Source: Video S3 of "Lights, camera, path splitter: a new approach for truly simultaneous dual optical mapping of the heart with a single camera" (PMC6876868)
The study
The authors build an optical mapping system that records membrane voltage and intracellular calcium together from whole, perfused rat and pig hearts, using one light source, an image splitter and one camera.

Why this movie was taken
It tests the system on a larger heart. An excised juvenile pig heart, suspended and perfused, is filmed during ventricular tachycardia (cycle length 150 ms). Blebbistatin was used to reduce motion. The heart carries RH237 (voltage) and Rhod-2 (calcium); this single-panel file is the voltage channel, identified by file number since the frames have no labels. Colour overlaid on the grey heart image shows the voltage signal; there is no colour key, so red as more depolarized and blue or uncoloured as less is presumed. Images were box blurred (15 × 15 pixels). Base to apex is about 5.0 cm; which end is which is not marked. Pig hearts were typically recorded at 406 frames per second, but this movie's frame interval is not stated.

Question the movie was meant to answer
How does electrical activity spread over the heart surface during the tachycardia?

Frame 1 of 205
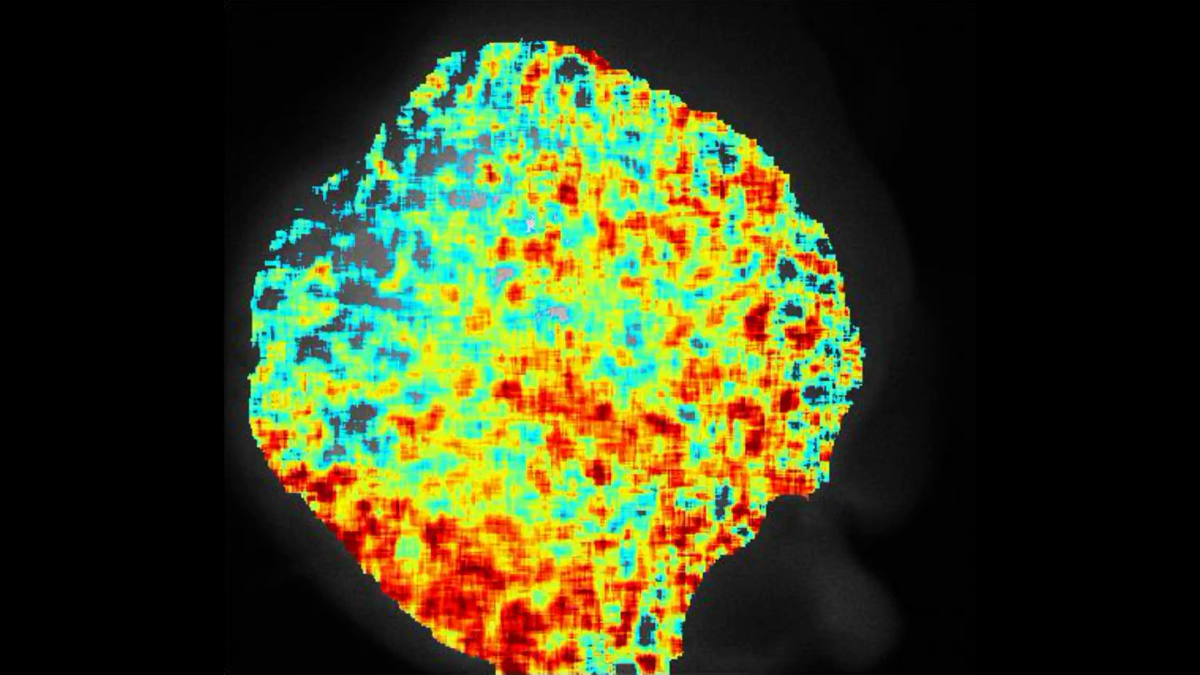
This is the surface of a whole, perfused juvenile pig heart, a sheet of ventricular muscle cells joined end to end by gap junctions. When one cell fires, sodium channels open and depolarize it within a millisecond or so, and current through the junctions brings its neighbours to threshold; calcium current then holds the plateau until potassium currents repolarize the cell. In normal rhythm the Purkinje network excites the ventricles almost together. In ventricular tachycardia, a re-entrant circuit or a rapid focus takes over, here every 150 ms, so each wave follows closely on recovery from the last. RH237 in the membranes reports voltage, while blebbistatin blocks myosin and so limits motion without stopping excitation. The movie asks what route the waves take.

At this moment the surface is not electrically uniform. Muscle along the lower margin appears most depolarized, the far side and a broken band across the middle are less so, and the opposite flank has the lowest signal and is probably nearest rest. The fine mottling is probably noise, since coupled cells could not sustain such patchy voltages over millimetres. One frame cannot separate an advancing front from a recovering tail, so the direction of spread and the mechanism remain open.

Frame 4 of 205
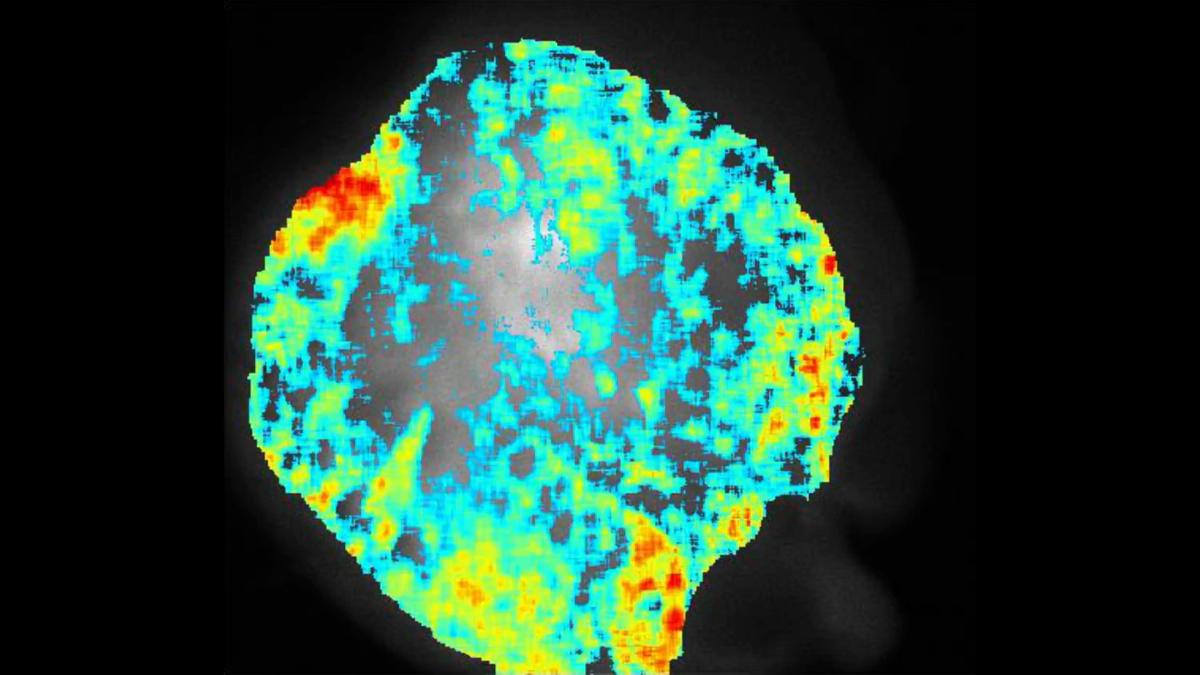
Most of the visible ventricle is repolarizing while a new excitation begins on the flank that was nearest rest. RH237 signal falls progressively over the centre and far side, and the margin that was most depolarized fades too, so that earlier signal was probably a recovering tail rather than an advancing front. Potassium currents are presumably outlasting the declining calcium current there.

On the opposite flank, a small strip of muscle at the heart's edge depolarizes, then strengthens and broadens inward. This flank had the lowest signal at the start, so its sodium channels had probably had longest to recover from inactivation, making it excitable while its neighbours are still finishing their action potentials. Such staggered recovery lets one wave follow closely behind another in tachycardia. The wave could have come round from the hidden side, broken through from deeper muscle, or started at a local focus; its first appearance at the edge does not distinguish these.

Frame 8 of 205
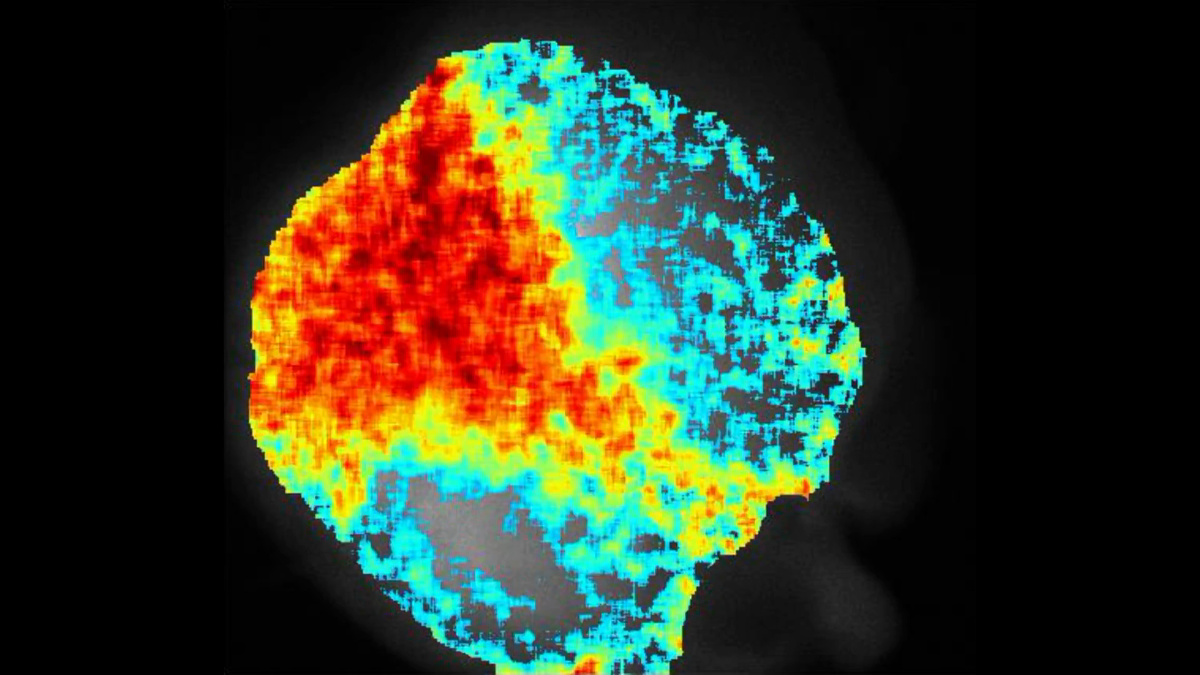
The new wave is now crossing the ventricle, as each depolarized cell passes enough current through gap junctions to bring its neighbours to threshold. From the strip at the flank, high RH237 signal spreads as one continuous region to about mid-surface. Muscle behind the front stays depolarized, as expected while calcium current holds the plateau, so the excited zone widens rather than travelling as a thin band.

The muscle ahead had first fallen to its lowest signal, suggesting that its sodium channels had recovered enough to carry the wave. Spread is uneven: a tongue leads diagonally toward the notch on the opposite margin, while muscle on either side of it is still low. Conduction is faster along fibres than across them in ventricle generally, so fibre direction may shape this tongue; deeper activation or uneven recovery could do the same. The front has not turned back on itself, so neither re-entry nor a focus is established.

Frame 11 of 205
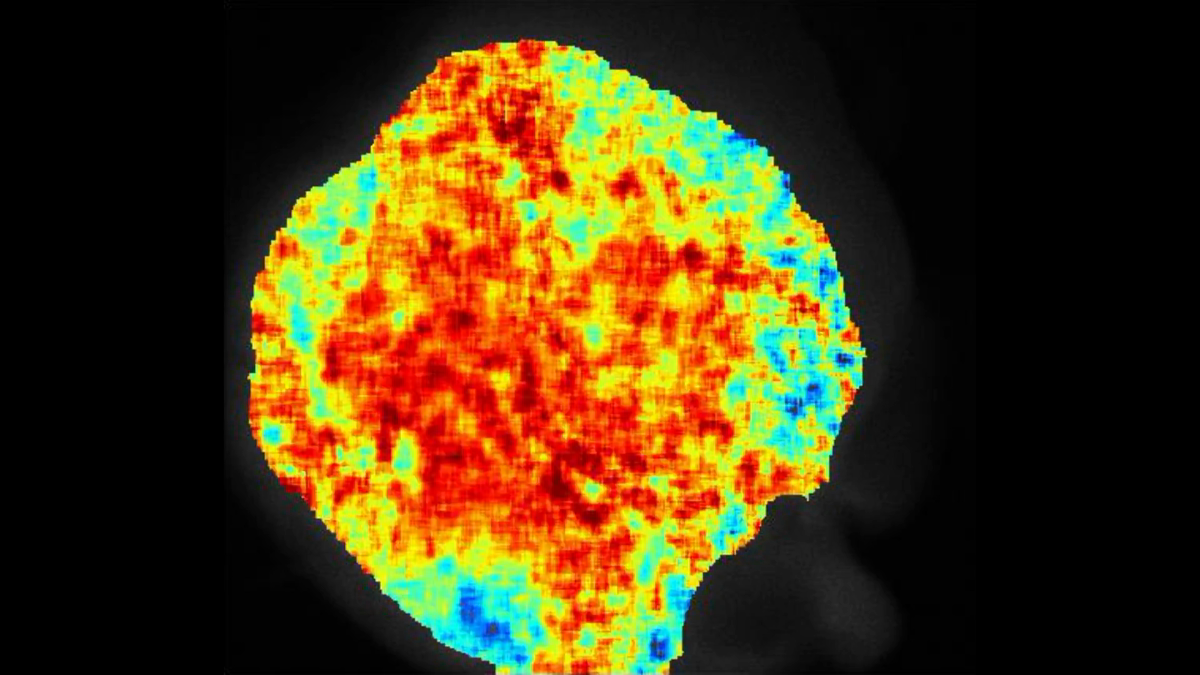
The wave has now captured most of the visible ventricle, with depolarized cells exciting recovered neighbours on both sides of the earlier tongue. High RH237 signal reaches the notch first, then fills the muscle flanking the tongue, advancing toward the far margin and the lower end beside the notch. Patches at both places still lag. The tongue therefore marked a faster or earlier-activated route rather than a corridor bounded by lasting block.

On the flank where the wave entered, muscle along the edge is losing signal, suggesting that potassium currents have begun repolarizing the cells that fired first. Recovery there is starting before the far margin is fully excited, so that flank may be ready early for the next wave. The overlay's cutoff may have changed, so I rely on contrasts within each frame.

One continuous front without a visible pivot fits a focus, deeper breakthrough or a circuit out of view.

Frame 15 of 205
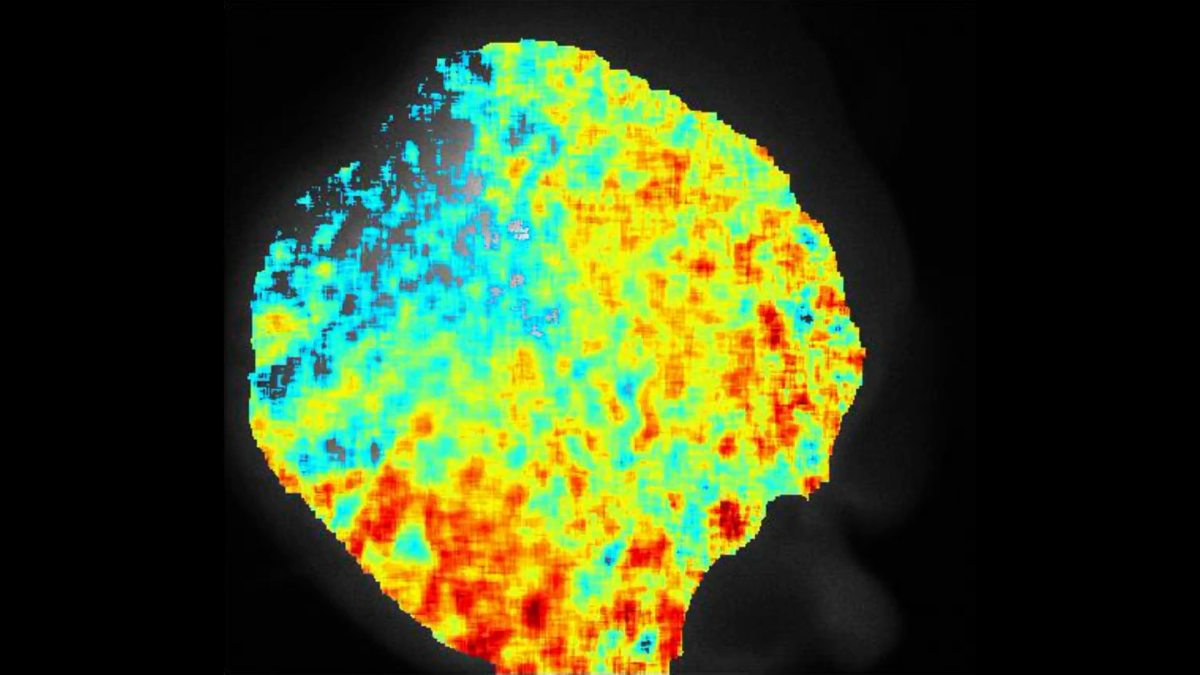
The wave has finished crossing the visible ventricle, and recovery is now following it from the entry flank. The far margin and lower end, which lagged, depolarized soon after the last note, so neither was blocked. RH237 signal then fell first along the entry flank, below the overlay's cutoff in places, and the low region spread inward to mid-surface. Potassium currents are presumably outweighing calcium current there and letting sodium channels recover.

Recovery broadly repeats the order of excitation. The route of the early tongue, from the centre toward the notch, is fading while the later-excited muscle on either side stays depolarized. Cells that fired first are therefore recovering first, with no need for large regional differences in action potential duration. The voltage gradient is broad, as expected when each cell repolarizes much more slowly than it fires.

The pattern resembles the opening frame, supporting its reading as a recovering tail. The entry flank is again nearest rest, but no new wave has appeared there.

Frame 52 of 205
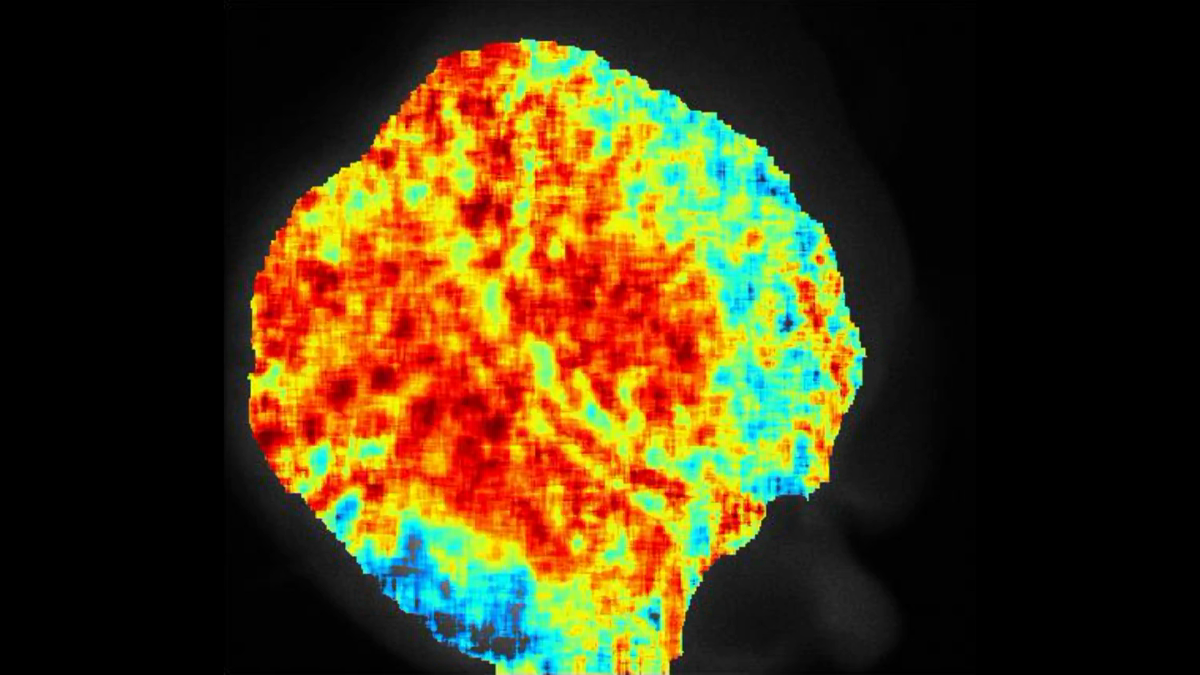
The tachycardia is holding to one stable route, repeating wave after wave. Each wave enters at the same edge of the flank, crosses the centre and reaches the far margin and lower end last. Here the same two regions still lag, almost exactly as they did 14 frames earlier. If those 14 frames are one 150 ms cycle, a wave takes roughly 90 ms to reach the lower end and about 70 ms to reach the far margin, or about 0.35–0.55 m/s in a straight line. That lies between the across-fibre and along-fibre speeds measured on paced, healthy pig epicardium, 0.27 and 0.65 m/s (PMC6553519), so no major overall slowing is needed.

Each new wave appears as a patch separated across the interior by low-signal muscle from the old wave's tail, which lingers at the lower end and far margin. In the latest beat, weak signal along the heart's edge bridged part of that gap, but it is broken and the wave had already begun farther up the flank. No convincing return path is therefore visible; a hidden or deep circuit and a focus both fit.

A diagonal strip toward the notch keeps signal when muscle beside it is lowest, so part of the earlier tongue may be vessel or residual-motion artefact.

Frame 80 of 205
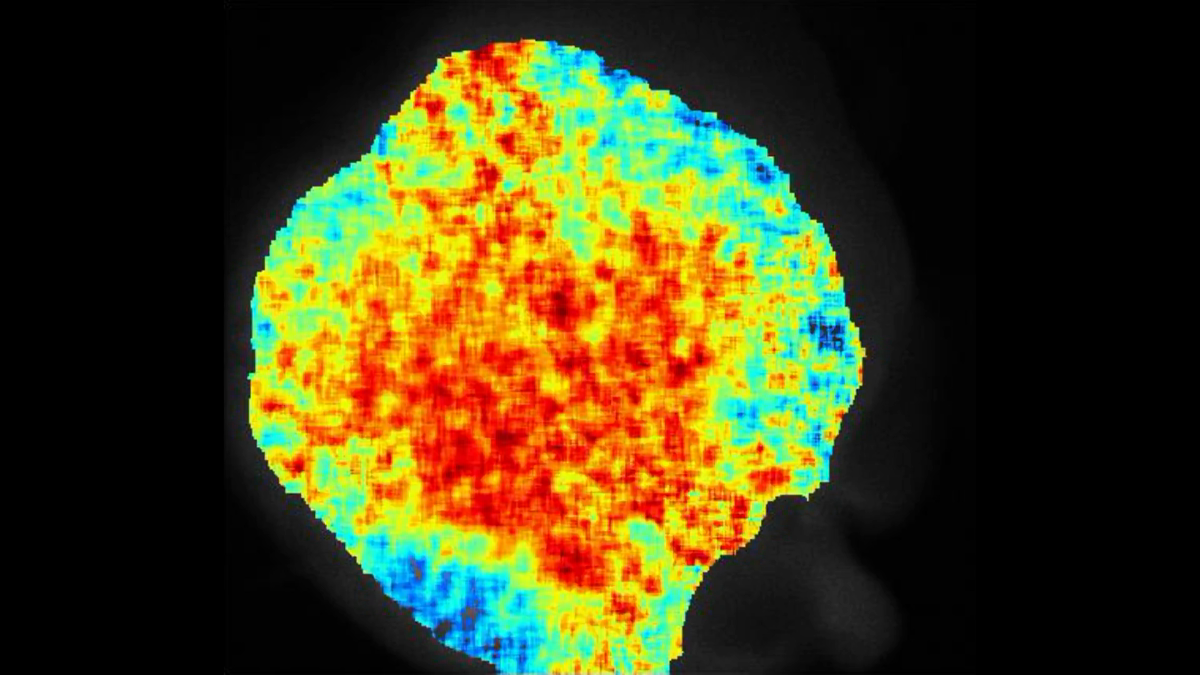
The ventricle is still locked to the same activation sequence, and two further waves have left no wandering front, new entry site or lasting block. Each time, muscle at the entry flank's edge fires after its surroundings have recovered, the centre follows, and the lower end is again among the last regions to depolarize. Such repetition fits a fixed focus or an anchored circuit better than drifting re-entry, although the return path could still be hidden.

The balance between front and tail differs slightly. The entry flank is now clearly losing RH237 signal while the lower end and parts of the far margin remain unexcited; at frame 52 it was still mostly depolarized. This frame simply falls slightly later after the flank's firing, by less than half a frame interval, and small beat-to-beat variation or per-frame scaling may add to it.

The diagonal strip does not keep step with the ventricle. It brightened about two frames after the flank fired near frame 47, one frame before it near 58 and two before it near 71, and it is now hard to see. Local action potentials conducted by this wave should hold a fixed place in the cycle, so the strip more likely reports motion with its own timing, perhaps along a vessel or groove.

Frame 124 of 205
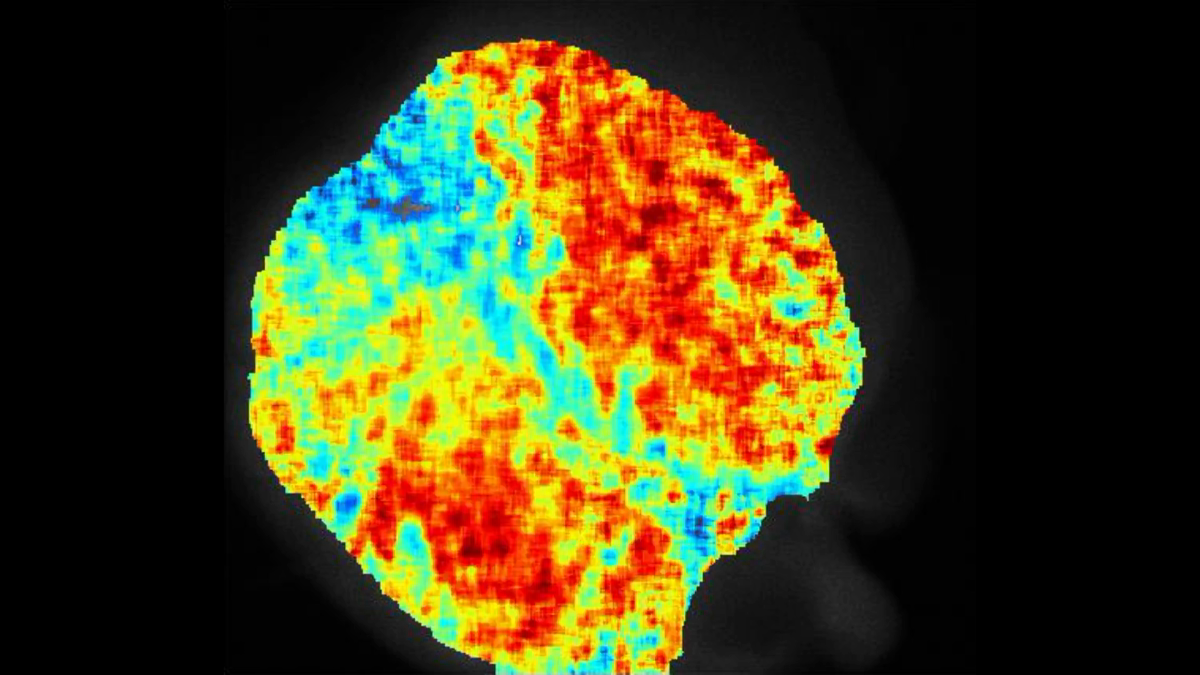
The tachycardia remains locked to the same route, with no sign of breaking up or of large alternation between beats. After roughly three more cycles, waves still enter at the same flank, spread through the centre and reach the lower end last. The recovery pattern here nearly matches the one 14 frames earlier: the entry flank low, the far side and lower region still depolarized.

If 14 frames are one 150 ms cycle, the entry flank keeps high RH237 signal for only about 80–90 ms, then falls below the overlay's cutoff briefly before firing again. Ventricular cells generally shorten their action potentials at fast rates, which leaves sodium channels just enough time to recover.

The diagonal strip now stands out as a low-signal gap between depolarized muscle, but its place in the cycle keeps changing. Near frame 95 it was bright together with its depolarized neighbours; near 118 it was bright while they still rested, and it then dimmed as they fired. A locally brief action potential would dim at the same point in every beat, so motion with a rhythm of its own, along a vessel or groove, is much likelier.

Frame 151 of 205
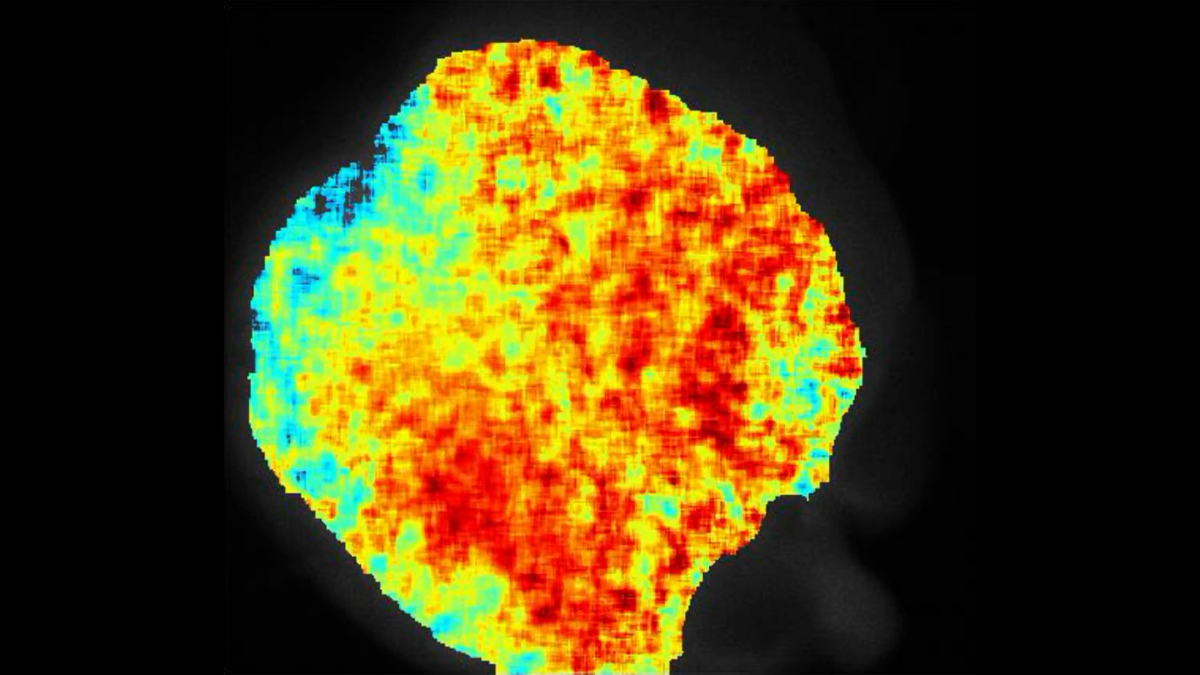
The tachycardia keeps its fixed route about two cycles later. Muscle at the entry flank's edge is again the first to recover, with RH237 signal near or below the overlay's cutoff, while the lower end and far side are still depolarized. In the latest cycle the wave again entered at the upper part of that flank, filled the centre and excited the lower end last, with no new entry site or obvious block. Sodium channels along the route are evidently recovering in time for each beat.

Weak, broken signal again ran along the heart's edge between the lingering lower tail and the entry flank. It could hint at a return path, but the edge brightens and dims partly with the same separate rhythm as the diagonal strip, and the wave starts high on the flank, away from the tail. It is therefore poor evidence for re-entry there, and a focus, deep breakthrough or hidden circuit remain possible.

The diagonal strip rose as two parallel lines while its neighbours were low, dimmed while they fired and now blends in. In these two beats its timing is opposite to the voltage around it, as motion across a vessel or groove could produce.

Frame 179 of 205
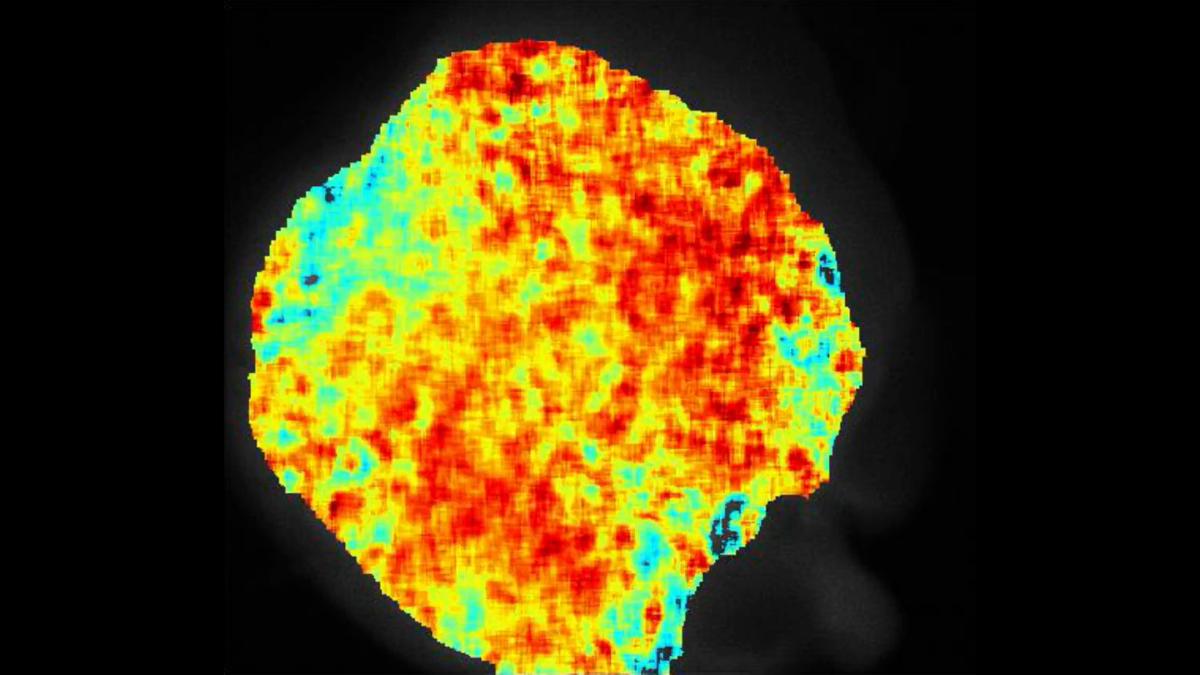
The tachycardia is stable: two cycles on, the ventricle has returned to nearly the same state, with the entry flank repolarizing while the far side and lower end hold their plateau. The flank's edge has slightly more RH237 signal than before, but that is within small timing differences and noise.

The latest cycle weakens the hint of a return path along the heart's edge. If the lingering lower tail had re-excited the flank, muscle nearest that tail should fire first. Instead, the upper edge fires first, and depolarization extends inward and down the edge toward the tail as the tail fades. A focus, deep breakthrough or hidden circuit all remain possible.

The diagonal strip has changed sides in the cycle. Two cycles ago it was bright between resting neighbours; near frames 166 and 176 it is bright together with depolarized ones. Voltage cannot shift like this while the muscle on both sides keeps time, so the strip probably shows motion at a different rate from the tachycardia. The rim beside the notch is also contaminated: it was bright when nearby muscle was low and dim when that muscle depolarized, so part of the apparent lower tail there is probably motion.

